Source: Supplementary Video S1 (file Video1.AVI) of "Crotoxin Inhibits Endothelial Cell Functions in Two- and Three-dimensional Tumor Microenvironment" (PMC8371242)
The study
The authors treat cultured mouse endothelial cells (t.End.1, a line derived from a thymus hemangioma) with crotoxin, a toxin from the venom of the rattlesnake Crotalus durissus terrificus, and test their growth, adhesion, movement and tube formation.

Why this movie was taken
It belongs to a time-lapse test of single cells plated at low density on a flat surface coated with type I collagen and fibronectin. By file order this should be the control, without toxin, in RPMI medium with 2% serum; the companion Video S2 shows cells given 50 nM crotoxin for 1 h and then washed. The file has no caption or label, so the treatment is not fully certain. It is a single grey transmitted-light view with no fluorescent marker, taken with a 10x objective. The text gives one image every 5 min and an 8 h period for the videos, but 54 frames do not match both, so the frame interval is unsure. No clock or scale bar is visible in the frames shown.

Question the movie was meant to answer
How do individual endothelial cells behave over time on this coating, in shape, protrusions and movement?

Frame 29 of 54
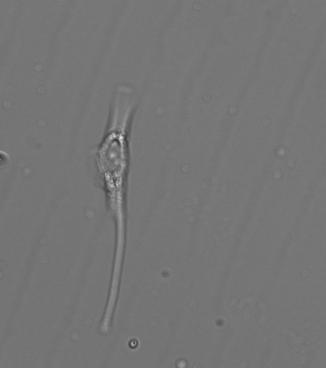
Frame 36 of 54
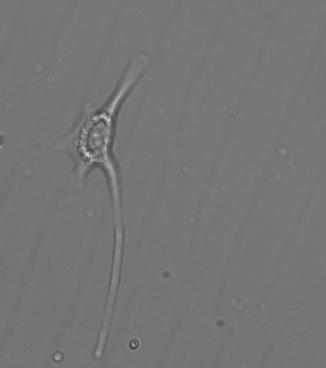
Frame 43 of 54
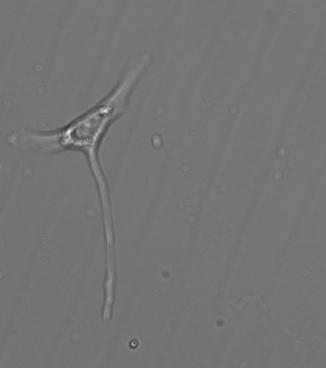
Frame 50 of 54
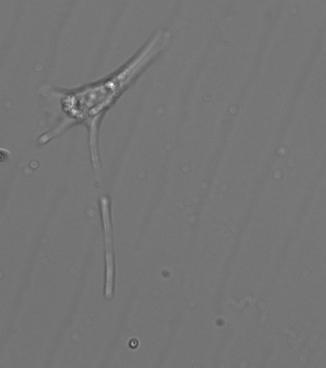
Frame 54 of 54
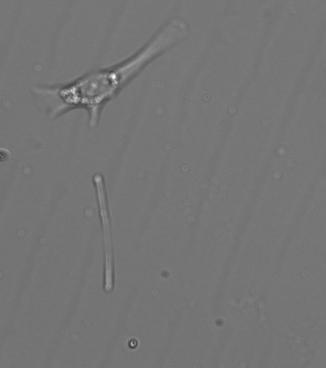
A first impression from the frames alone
One thick front travels up the tail before the break and continues in the severed piece. A thickened region starts near the tail tip (about frames 43-44), and its body-facing edge moves toward the cell. By frame 49 that edge is the blunt near end of the distal segment. It keeps advancing through frames 50-54 after the connection is lost, slowing and ending in a small rounded bulb, while the far end also creeps the same way. The edge's path looks continuous across the break, so the process moving it may not need the cell body. Possibilities are cytoplasm flowing within a residual membrane tube, contraction from the adhered far end, or a motile nucleus-free fragment following the tail's track. The advance is seen; the cause is inferred.

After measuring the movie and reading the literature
Severed cell tail lengthens toward its cell
In the one cell seen to do this, the piece of tail left behind when the tail thinned and broke did not shrink back but lengthened by about a fifth toward the departing cell, though most of that happened before the last faint link was lost from view.

The boldest claim kept is narrow: one severed tail piece, in one cell, in one of two movies, lengthened toward its departing cell. Whether it did so by itself is not shown; the link is undetectable in only three frames.

The endothelial cell grows a long tail, moves on, and loses the distal part. The first reader saw one thick front running up the tail and continuing in the severed piece, so that the process might not need the cell body.

The cell-directed motion is real. The field is steady, and the edge of the thick region moves from y = 266 to 175 over frames 44-54. A single unbroken front is not secure: a compact packet advances to frame 47, disperses in frame 48, and a sharp edge appears about 44 px further on in frame 49.

The break is later than it looks. A faint strand spans the gap in frames 49-51 and is within background in frames 52-54. The cell could therefore have contributed through frame 51.

The most useful measurement is length. By four contrast measures, with and without background subtraction and with added noise, the piece lengthens about 17-21% over frames 49-54 (settings that caught the strand are left out). Against autonomy, most of this falls between frames 50 and 52, as the strand is lost. In the strand-free frames the near end still advances 7-8 px and the piece lengthens 3-6 px. The middle dims and the near part brightens, giving a dumbbell, but most middle dimming precedes frame 52 and one near-part measure dips in frame 53. Shortening of the whole piece, recoil and pure sliding are contradicted.

The cause is untested. I infer that cytoplasm is redistributed within the piece and refills or extends along the residual sleeve (about 45%). A stretchy, invisible strand (about 27%) and active protrusion (about 22%) remain open. A membrane marker, an actin marker and faster, longer imaging would separate them.

The companion movie has a process that thins and withdraws but leaves no visible piece, so repetition is untested. Figures 3, 6 and 7 and the passages read do not report the event. The nearest opened paper shows needle-cut nucleus-free fragments that bleb; severed platelet-like processes form barbells. What remains new is one spontaneous case of lengthening toward the lost cell. Ten searches and incomplete reading cannot exclude an earlier report. It is a modest new case of a known kind.

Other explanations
(1) Pull by a residual strand (about 27%). For: strand present in frames 49-51, when most lengthening occurs. Against: none detected in frames 52-54, when the end still advances 7-8 px; the gap widens 27, 35, 43, 45 rows in frames 51-54, so an inextensible link is excluded; no recoil is seen. A stretchy, invisible thread is not excluded.
(2) Active protrusion of a fragment with no visible nucleus (about 22%). For: advance and 3-6 px lengthening with no detectable link. Against: no lamella or ruffle visible; three frames only; no net crawling of the whole piece shown.
(3) Contraction or recoil toward an adhered far end (below 3%): contradicted for the piece as a whole, since the near end moves away from the far end and length grows by every working measure. Local contraction at the far end that pushes cytoplasm forward is not excluded and belongs to the main reading.
(4) Whole-piece sliding as the sole cause (below 2%): near end moves about 24-26 px, far end about 5-8 px in frames 49-54. A small sliding part is possible.
(5) Drift, focus or compression (about 2%): stage and bead steady; lengthening survives background and noise tests. Compression blocks do limit strand detection.

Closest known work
Nearest opened: PMC4552846 (by keyword). Dictyostelium cells and human leukocytes cut with a needle; the nucleus-free piece remains active but blebs, and in Dictyostelium is said not to migrate. Same: a nucleus-free piece changes shape alone. Left as new: a spontaneous break, a tail piece, and lengthening toward the departed cell, in one endothelial cell.
PMC6194603 (by keyword): megakaryocytes and CHO cells with a mutant platelet integrin form microtubule-driven processes; severed barbell-like cytoplasts have dynamic microtubules. Same: severed process, two thick ends. Differs: cell type; no post-severing advance toward the body in the passages read.
PMC11473597 (by keyword): review of migrasomes and of 50-250 nm retractosomes from broken retraction fibres, with tube pearling. Same: rear membrane breaks and is left. Differs: much smaller vesicular products.
PMC4805541 (by keyword): actin waves widen neurites and run body to tip. Same: travelling thickening. Differs: opposite direction, intact neurites.
From memory, not checked: motile keratocyte fragments, fibroblast 'microplasts'.

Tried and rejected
Width from flanking dark lines was too coarse. Profile cross-correlation gave unstable shifts in frames 33-37 and 41-42, so no wave speed is claimed, although broad cell-directed bands are visible around frames 33-37. The single-front claim was not accepted because of frame 48. Contraction of the whole piece and pure sliding were rejected by length. Frame 45 near the tip was discounted because floating debris touches it. The 'centre 7' edge setting was discarded for frames 49-50 because it caught the strand. My first figure of 8-9 px strand-free advance was coarse whole-pixel reading; the sub-pixel retest gives 7-8 px.

